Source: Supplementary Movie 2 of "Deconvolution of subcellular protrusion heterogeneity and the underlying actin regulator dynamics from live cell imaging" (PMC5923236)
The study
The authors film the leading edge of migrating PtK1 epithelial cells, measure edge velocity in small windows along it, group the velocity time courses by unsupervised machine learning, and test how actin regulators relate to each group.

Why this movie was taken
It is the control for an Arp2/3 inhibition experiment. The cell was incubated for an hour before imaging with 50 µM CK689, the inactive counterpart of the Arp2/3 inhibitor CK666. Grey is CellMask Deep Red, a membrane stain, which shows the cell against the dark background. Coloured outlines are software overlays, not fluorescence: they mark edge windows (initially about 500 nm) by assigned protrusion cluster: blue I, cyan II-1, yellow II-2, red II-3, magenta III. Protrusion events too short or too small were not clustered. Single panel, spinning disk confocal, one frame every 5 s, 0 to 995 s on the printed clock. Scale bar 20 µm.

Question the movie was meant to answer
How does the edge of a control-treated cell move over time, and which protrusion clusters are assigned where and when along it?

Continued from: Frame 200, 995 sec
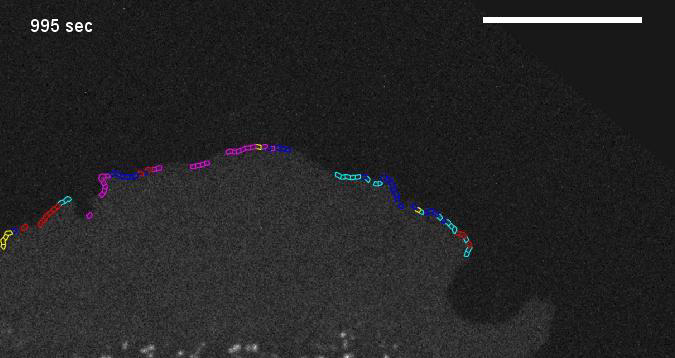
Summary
In a spreading sheet like this PtK1 cell's, branched actin assembly pushes the membrane out, while rearward flow, contraction, adhesion and membrane tension oppose or shape that advance. CellMask shows only the resulting edge motion, so these causes are inferred. Neighbouring micrometre-scale stretches stayed out of phase throughout.

From 0 to 235 s the central lobe advanced, its flank most (up to about 4 µm between 75 and 200 s), while the cleft beside it deepened. By 335 s the lobe's crest had stalled. It retracted from about 435 s and had largely collapsed by 560 s, leaving fingers that yielded by 665–730 s. Meanwhile the lower flank built a protruding arc, and the cleft's far wall advanced until the cleft closed from its deep end (560–665 s). From 750 s the notch left by the collapse refilled, accelerating to about 7 µm/min before slowing, and became the crest of a broad dome by 995 s. The flank hollow deepened and the lowest lobe finally withdrew.

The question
The movie answers this partly. Edge motion is clear: local, asynchronous protrusion and retraction, with former hollows becoming fronts (0, 430, 620 and 995 s). Labels appear first by 180 s (III on the cleft's far wall), then II-3 and II-2 above the lowest lobe by 235 s, II-1 by 315 s and I by 365 s. They mix along the edge and become widespread; at 995 s III dominates the dome's crest, while I, II-1 and II-3 lie along the outer lobe.

III twice accelerated visibly, after 380 s and from 750 to about 840 s, but some labels preceded or contradicted visible advance. Early protrusion was unassigned; the flank's began within filming and lasted only about 2 min, and later work from the group clustered only events longer than 250 s (PMC11538677). Judging the clusters needs velocity traces; judging CK666 needs many cells, and that later work reports that it reduces accelerating protrusions relative to CK689 (PMC11538677).

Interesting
Deep hollows often became the next fronts: the cleft, the upper-flank hollow and the central notch all refilled. Retraction or concavity may favour renewed assembly. In other cells the WAVE complex enriches at saddle-curved and flattening membrane, which could straighten lagging edges (PMC8185649), yet Snx33 is proposed to inhibit actin assembly where membrane curves inward (PMC10499897). Confidence is low to moderate, since the last flank hollow kept sinking. Correlating curvature and prior retraction with onset across cells, then imposing concave edges with micropatterns, would test this.

Retraction left spikes, fingers and a thread that outlasted the surrounding sheet, then yielded at different times; the DMSO companion film shows similar fibres between retracting arcs. Adhesions or actin bundles probably set where withdrawal pauses (moderate confidence). Imaging paxillin and F-actin together, and cutting single spikes with a laser, would test this.

The cleft zipped shut at about 12–14 µm/min between 620 and 645 s, two to three times faster than the lobes usually protruded, and its last thin slit vanished by 635 s. The 3 µm jump of the outline at 625 s overstates this, because the slit still ran deeper. Convergence of the cell's own walls is likely; fusion is uncertain. Volume imaging with an extracellular dye, plus electron microscopy, could separate contact, overlap and fusion.

